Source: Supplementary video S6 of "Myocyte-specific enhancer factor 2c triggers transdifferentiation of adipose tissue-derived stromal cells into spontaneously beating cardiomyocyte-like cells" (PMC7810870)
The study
The authors isolate the stromal vascular fraction (SVF), a mixed cell population, from the inguinal subcutaneous fat of adult C57BL/6J mice. They grow it on uncoated plastic in minimal medium (IMDM, 10% serum, 2-mercaptoethanol) without added inducing factors, and ask what cell types appear and what controls their fate.

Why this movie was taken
It belongs to a series of live recordings of the primary culture at different ages, to document cell shape and behaviour. If it is S6, it shows day 28 at high magnification. The cells are not genetically modified. The image is a single greyscale phase-contrast panel with no fluorescent marker, so brightness reports optical contrast, not a molecule. No clock or scale bar is visible in the frames seen; frame interval and scale are not known.

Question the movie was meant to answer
What do the cells in this culture look like, and does any part of the field move over time, where and in what pattern?

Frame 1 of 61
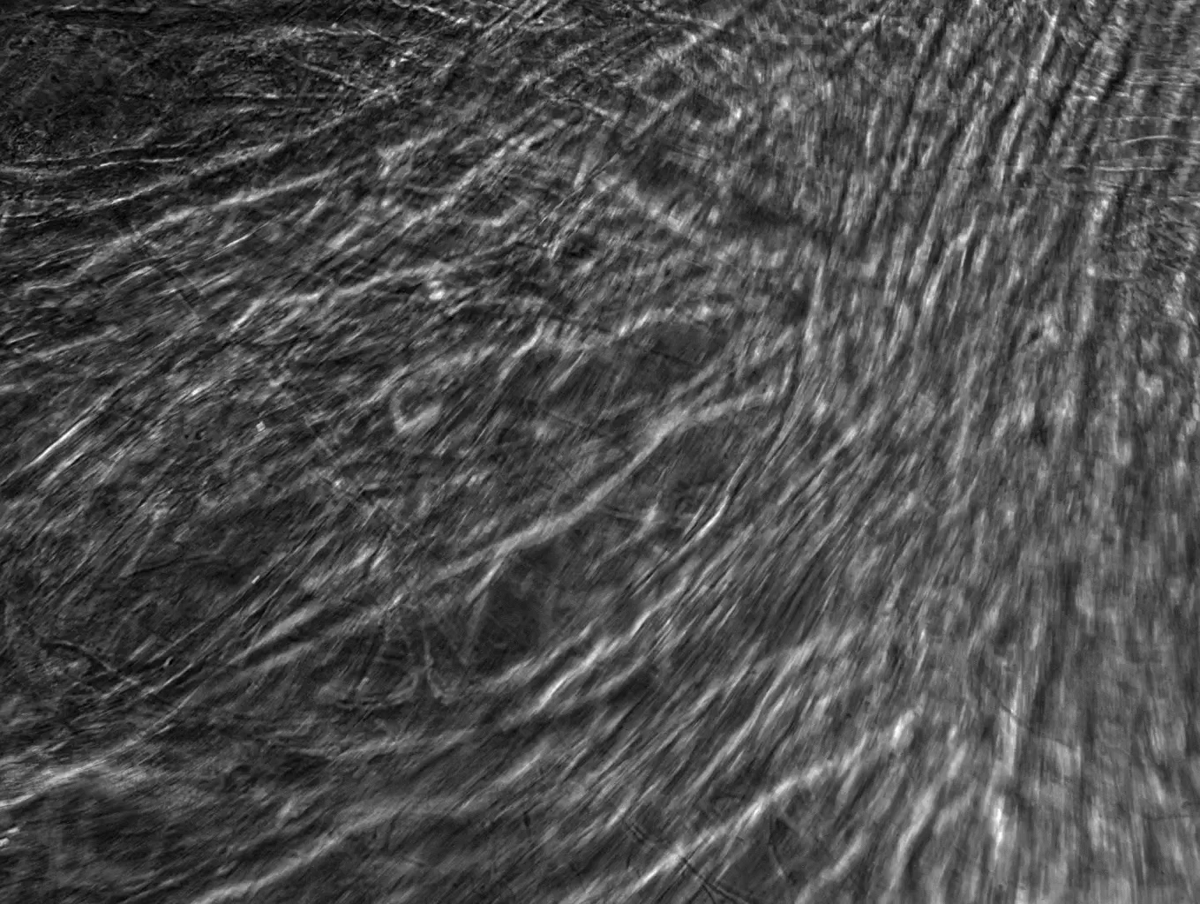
The stromal cells have built a dense, layered, tissue-like sheet: long, thin cells lie side by side in bundles that run nearly parallel on one flank and fan out obliquely across the rest. Freshly isolated SVF is known to mix adipose progenitors and fibroblast-like cells with endothelial cells, pericytes, smooth muscle and immune cells. On plastic with serum, the adherent spindle cells usually multiply to confluence, align with their neighbours, deposit collagen-rich matrix and pull on it through actomyosin.

Here the crowded alignment and crossing strands fit an old, overgrown culture. Thicker, long phase-bright strands run through the sheet; they could be multinucleated myotubes, cords of bundled cells, or folds and matrix cables under tension. No nuclei or cross-striations can be resolved with confidence, so shape alone does not identify muscle, and I see no obvious clusters of lipid-filled adipocytes.

The recording asks whether any of these cells move. Muscle-like cells would shorten when calcium rises and activates actomyosin, dragging attached neighbours; rhythmic, repeatable shortening would suggest excitable cells, and simultaneous movement would suggest electrical or mechanical coupling. Slow drift would instead suggest migration or stromal traction. A single frame shows the architecture but cannot yet show contraction.

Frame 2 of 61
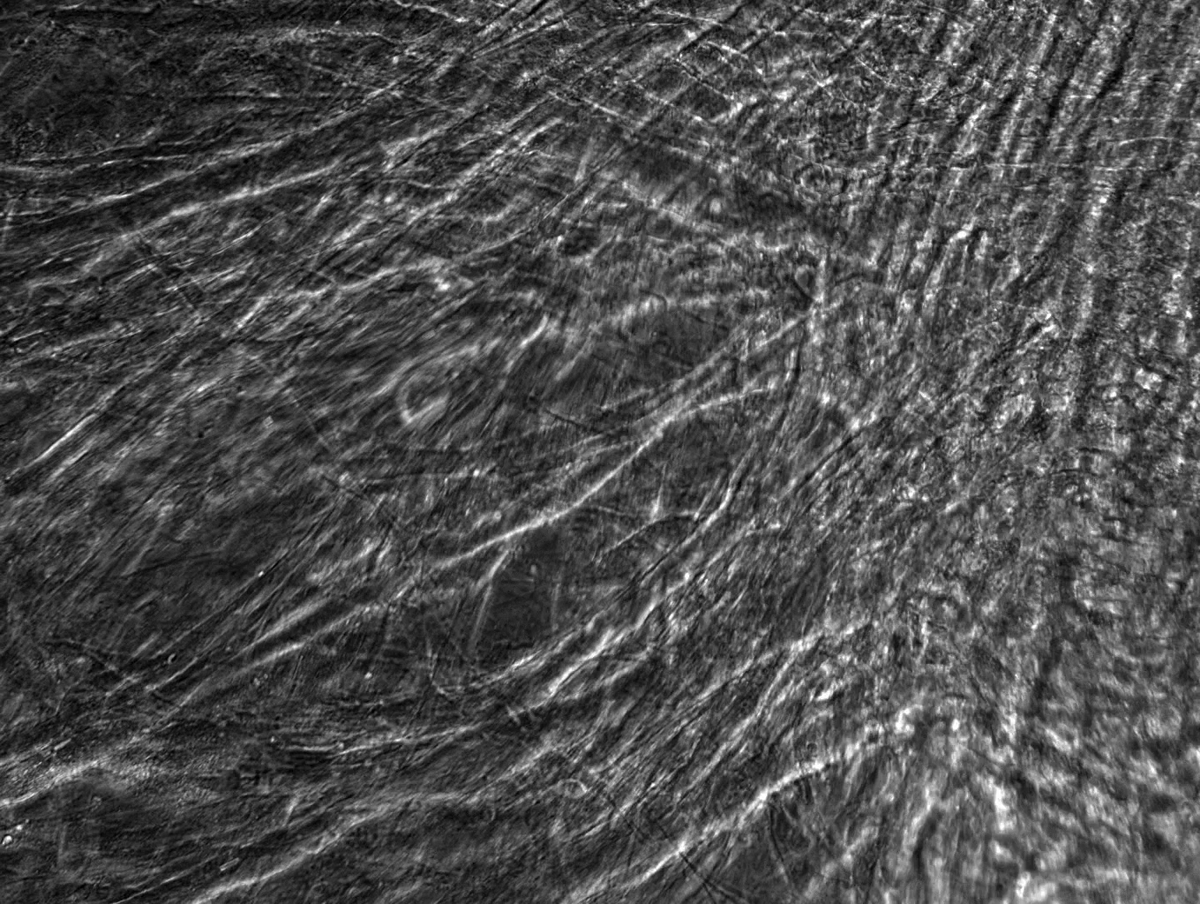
The sheet was probably moving fast when the first frame was taken, and has now nearly stopped after travelling toward the straight parallel bundles at the far end of the dense flank. Its texture was smeared into long parallel streaks and now resolves into granular cell detail, with short crosswise bands that could be cells or buckled folds. Much of the apparent alignment of the granular flank in frame 1 was therefore motion blur tracing the direction of travel, although true lengthwise strands remain in the straight bundles.

The movement is regional but broad. The long oblique strands travel with the flank at their inner ends, by a nearly equal amount, and the shift fades only toward the opposite side of the field, where tissue is better anchored. Movement fast enough to blur within one exposure fits a muscle-like twitch, in which calcium-triggered actomyosin shortening pulls on attached neighbours, better than migration or slow stromal traction. A focus change could add sharpness but would not explain directional streaks or a shift. Whether the movement repeats remains open.

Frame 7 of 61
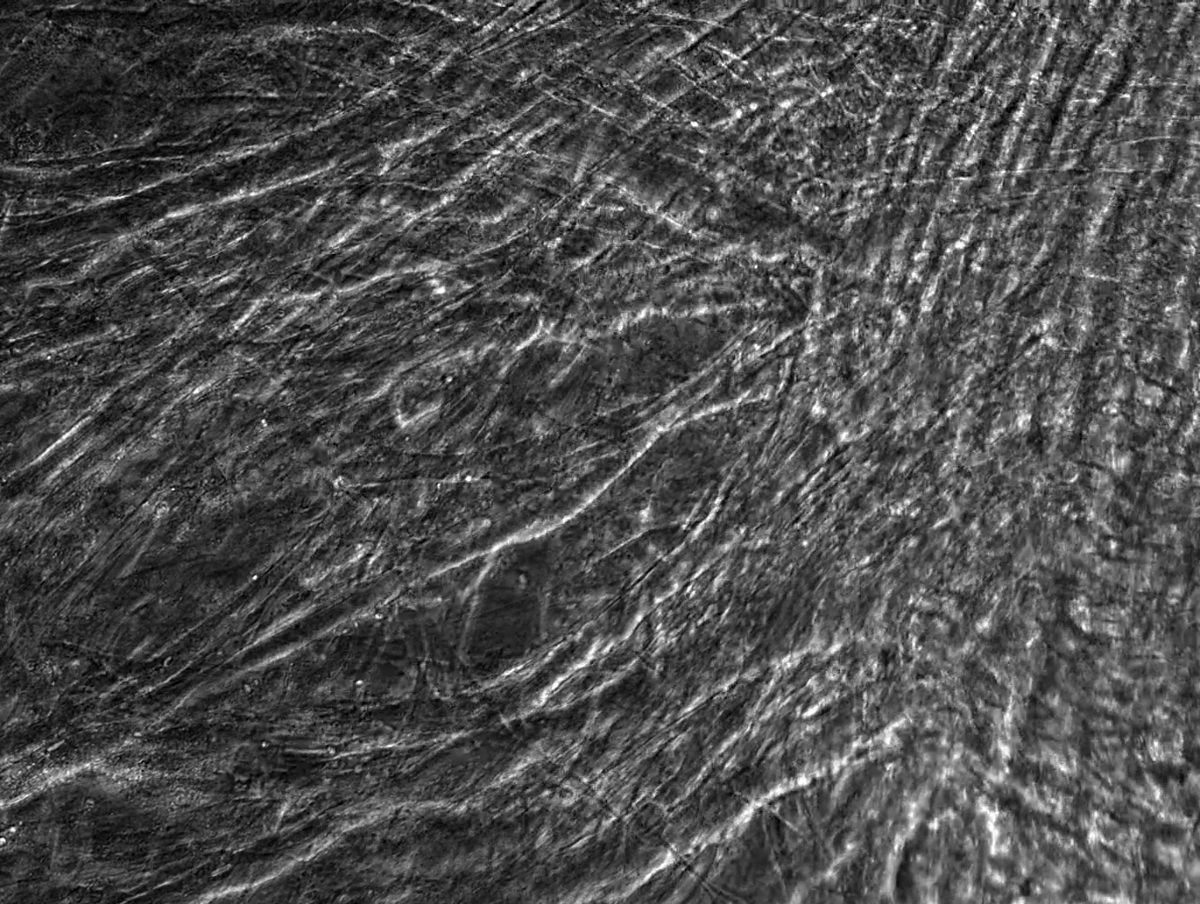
The sheet relaxes after the fast movement, as in the relaxation phase of a twitch. The granular flank slides back along its long axis, away from the straight bundles, and by frame 7 about three quarters of the pull has been undone. The oblique strands that meet the flank slide back along their own length by a similar amount at their inner ends, while their far ends move much less. The middle of the sheet, still faintly streaked obliquely, sharpens into distinct strands and cell edges. No second fast jerk interrupts this slower return.

The strand-bearing middle and the flank move as one, so the two regions are mechanically linked.

The simplest reading is that contractile cells in the dense flank and bundles had shortened and drawn the strands after them. As calcium falls and cross-bridges detach, stretched cells and matrix would recoil toward their anchored ends. Active shortening of some strands could contribute, and their outlines do not thicken or slacken enough to decide. A repeat from the same starting position would separate repeated beating from one isolated pull.

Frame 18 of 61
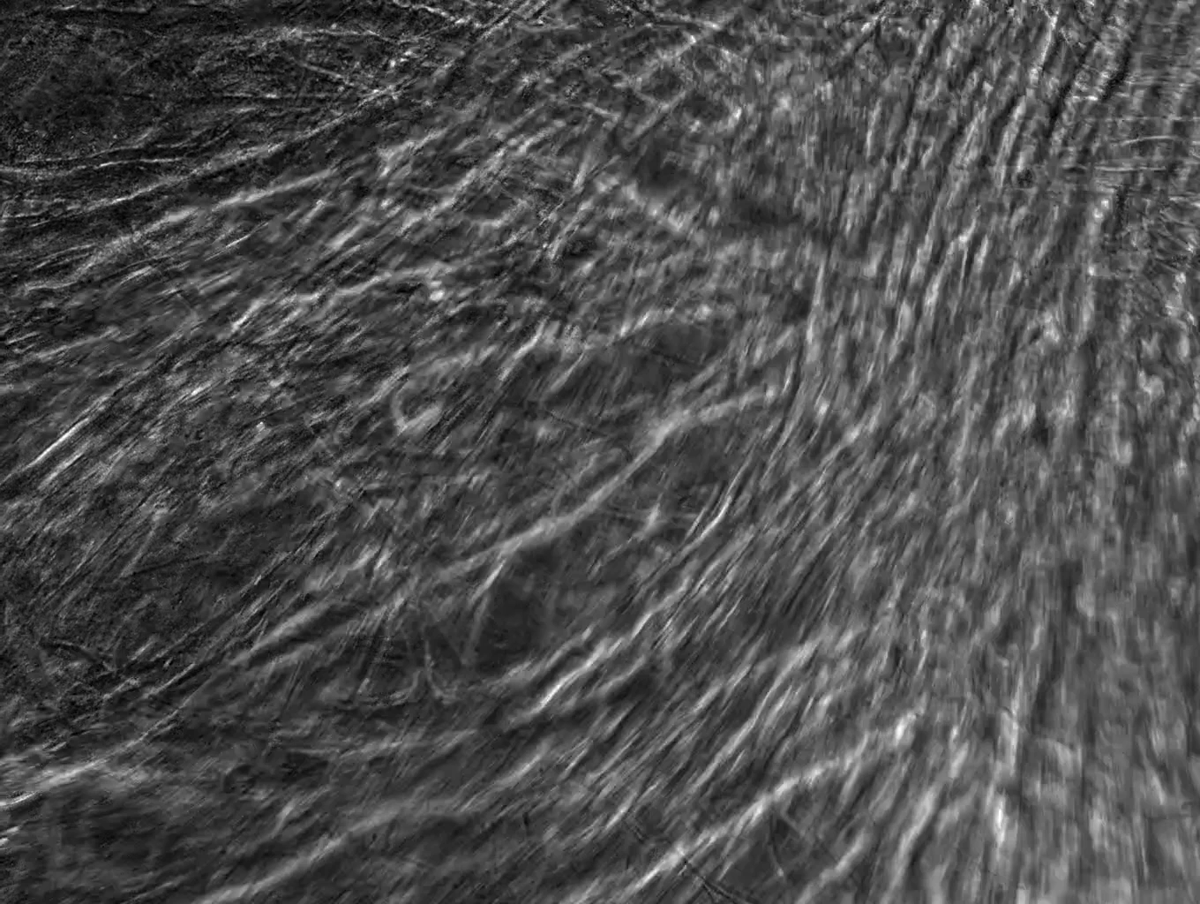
The tissue twitches again. After the slow settling, the sheet finishes its recoil and lies almost still, with sharp cell edges through frame 16. By frame 18, the dense flank and the strand-bearing middle have smeared into streaks. The far corners of the sheet stay sharp, so this is local movement rather than lost focus. The streaks run along the flank's long axis and turn oblique through the middle, much as in the first frame, suggesting the same region is pulling along the same lines.

A long rest followed by an abrupt jerk fits excitable, muscle-like cells, in which a calcium rise triggers actomyosin shortening; stromal traction would normally be far slower. The return to rest now makes one isolated pull unlikely, but two events do not establish a regular rhythm. Flank and middle move within the same frame, so the contractile cells may fire together, or a smaller group may drag passive neighbours through shared matrix. Cardiac, skeletal and smooth muscle identity cannot be separated here.

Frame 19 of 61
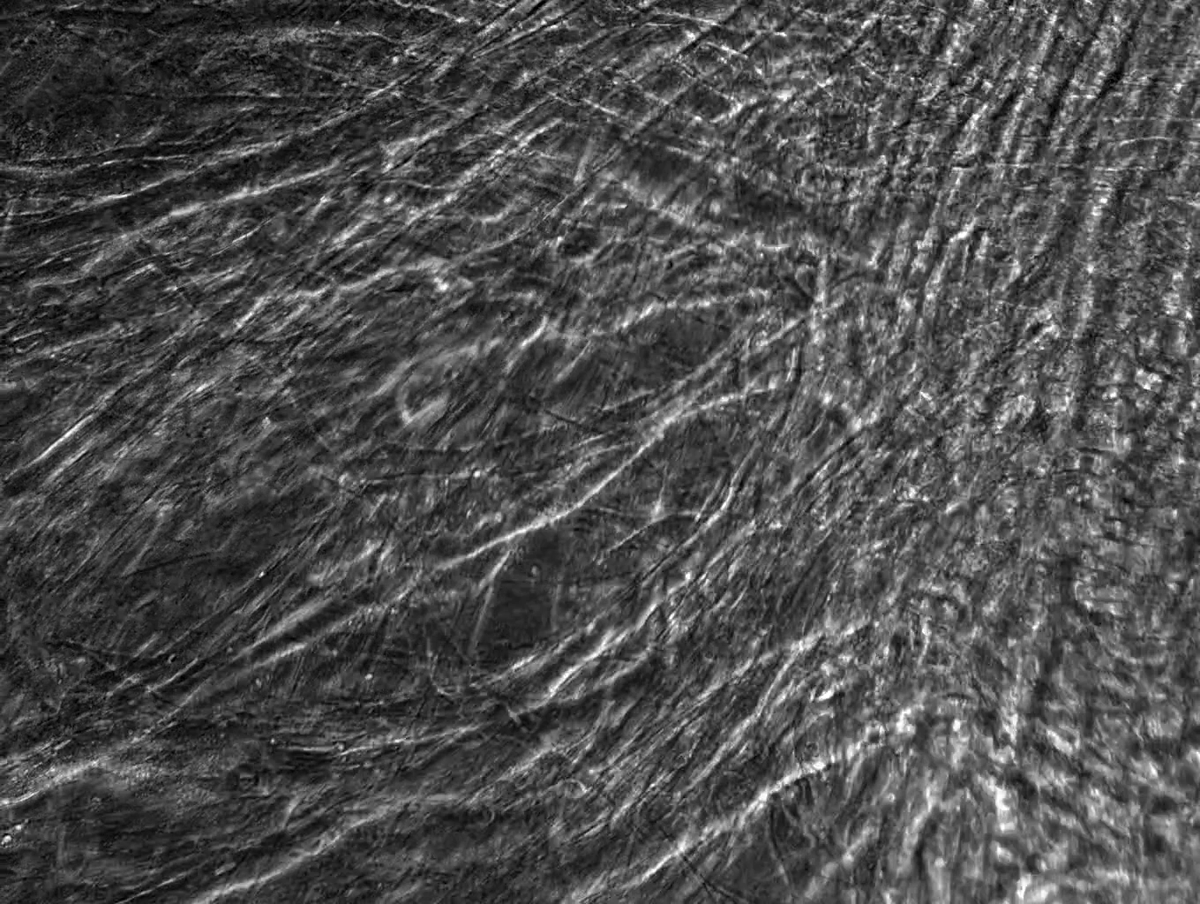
The fast phase of this second twitch is already ending, so the tissue is probably near full shortening, where actomyosin force is balanced by the stretched matrix and anchored neighbours. The dense flank loses its lengthwise streaks and resolves into granular detail crossed by short bands, while the middle keeps only faint oblique smearing. The inner ends of the long strands have been carried toward the straight bundles almost as far as the flank, and their far ends much less, so the outer parts of the strands are being stretched.

The first two frames showed the same sequence and the tissue ends in nearly the same place, which strengthens the case for one contractile region repeating one movement. The tissue's advance grows steadily along the bundles and flank, so this whole column is shortening along its length, by roughly 3%, rather than being moved as a rigid block. The crosswise bands lie roughly at right angles to the streaks, but similar lines crossed the resting flank before this pull, so they are more likely fixed folds or cell edges than buckles made by shortening. The onset alone gives no conduction direction, and two twitches cannot establish a rhythm.

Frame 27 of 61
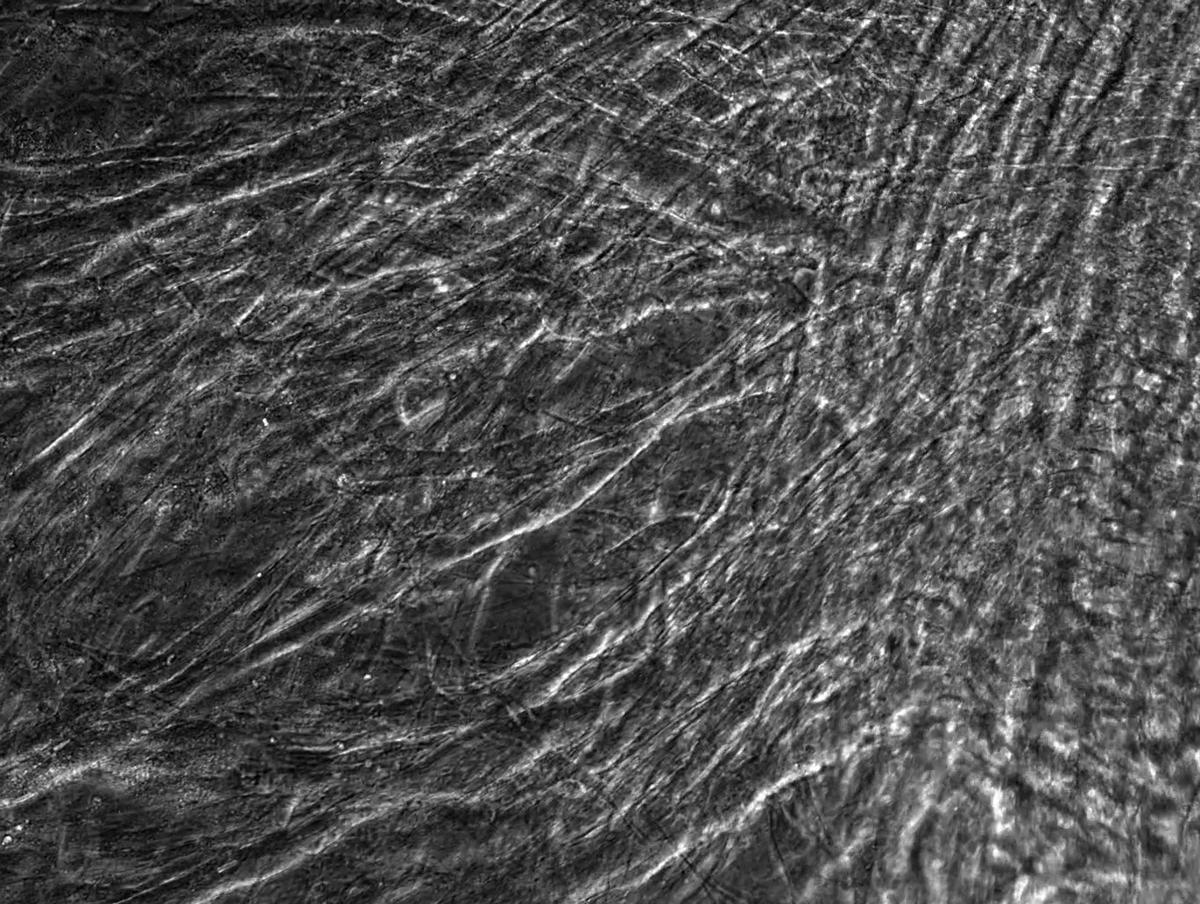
The contractile region fires a third time, so one pathway of repeated shortening and relaxation now looks established, but its pacing is uneven. After the second twitch the flank and adjoining strands recoil gradually through frames 20 to 23, then smear abruptly at frame 24, while about a third of the shortening still remains. By frame 26 they are sharp again, close to their position after the second twitch, and by frame 27 they are starting back. This pull follows the previous one by about six frames, against roughly seventeen between the first two, and without the long rest seen earlier.

The excitable cells can therefore refire before the tissue has fully relaxed. The peak is no higher than before, so the early pull does not visibly add to the remaining shortening; each twitch seems to recruit about the same cells against the same load. The uneven timing suggests spontaneous triggering, by unstable membrane pacemaking or calcium release. In other mouse SVF cultures, spontaneously beating thick, multinucleated tube-shaped cells needed external calcium and had a cardiac-like rather than skeletal contractile phenotype (PMC4206990), but twitching skeletal myotubes would look much the same here.

The crosswise bands persist in the partly recoiled tissue, further favouring fixed folds or cell edges.

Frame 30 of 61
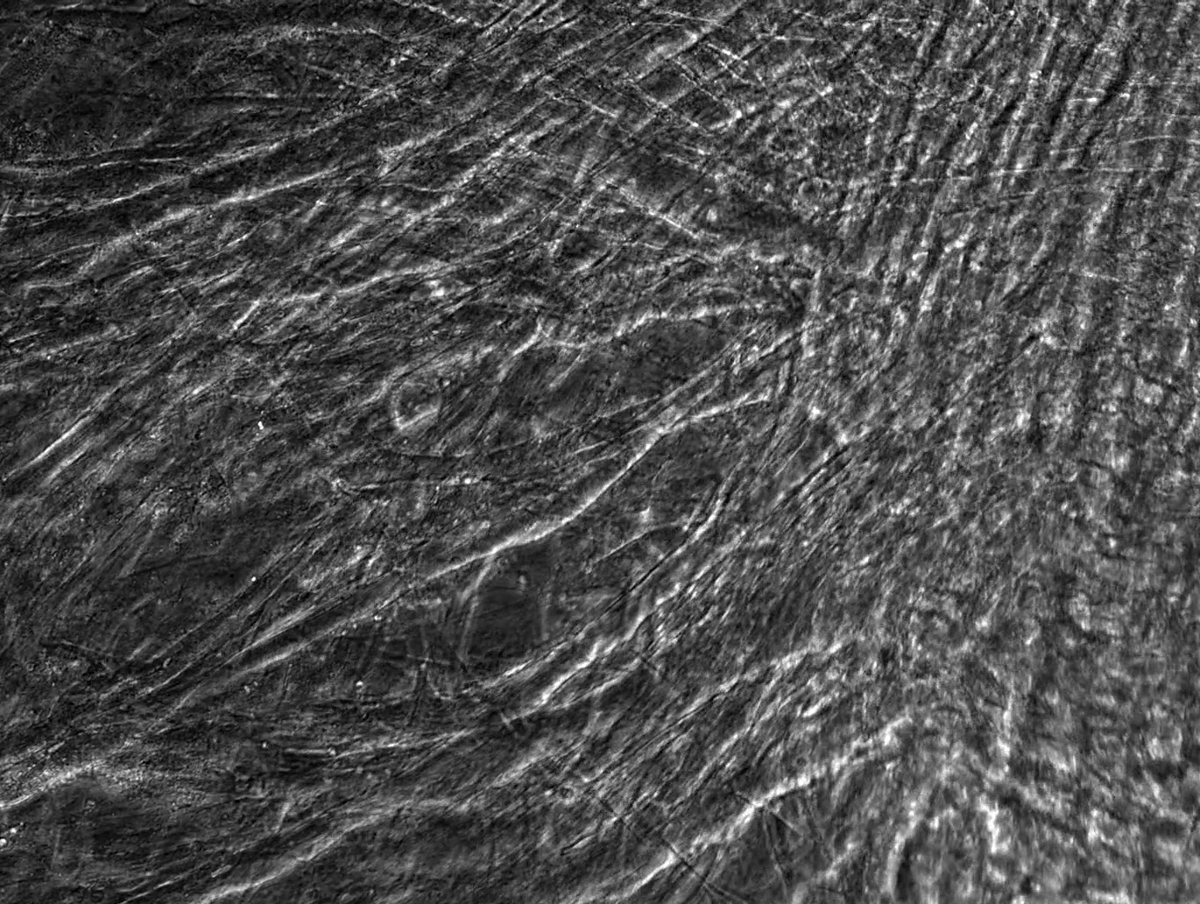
The tissue is relaxing from its third twitch, with no new pull. The strands where the middle meets the dense flank slide back along their own length, away from the flank, while their far ends move much less. The granular flank also slides back along its long axis. The return starts gently, runs at a nearly steady pace through frame 29 and only begins to slow by frame 30, with about two thirds of the pull undone. A gentle start fits calcium being cleared and cross-bridges detaching over several frames; the slowing fits stretched matrix and cells nearing balance with their anchors.

This is the same route as the recoil after the earlier twitches, so the tissue behaves as an elastic load returned by its anchorage. Displacement is smallest near the far end of the straight parallel bundles and grows steadily along them and through the flank. Both parts are therefore lengthening as they relax, so contractile cells are probably spread along this whole column, with its far end held nearly fixed.

The crosswise bands travel with the tissue without fading, further favouring fixed folds or cell edges over contraction buckles.

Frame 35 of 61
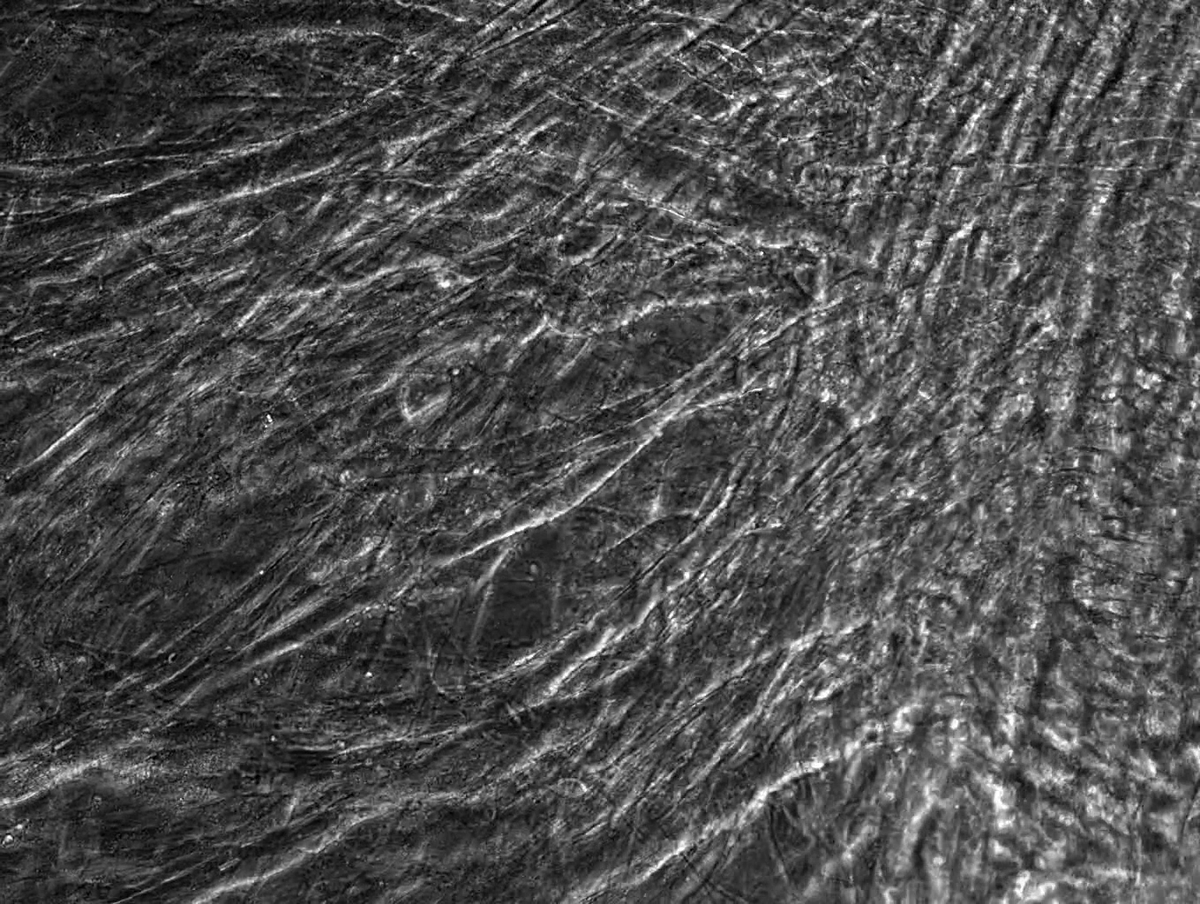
The contractile region fires a fourth time. The tissue undoes the last third of the third twitch through frame 33, slowing almost to rest, then the flank and adjoining strands smear abruptly at frame 34. By frame 35 most of the sheet is sharp again and displaced along the flank toward the straight parallel bundles, with the oblique strands drawn the same way. The pull therefore runs opposite to the recoil, as expected for active shortening followed by elastic return.

The lower granular flank travels farthest and the far end of the bundles least, with a steady gradient between them. Bundles and flank thus each shorten by about 3% of their length, so neither is merely towed by the other, and contractile cells probably lie along both.

This twitch comes about ten frames after the third, following gaps of roughly seventeen and six, yet it reaches nearly the same peak. The cells thus repeat without a steady beat, probably through spontaneous calcium rises or unstable membrane firing. No stimulus is described, and the irregularity alone cannot distinguish skeletal myotubes from immature cardiac-like cells. The crosswise bands appear both before and after the pull, so they are not made by it.

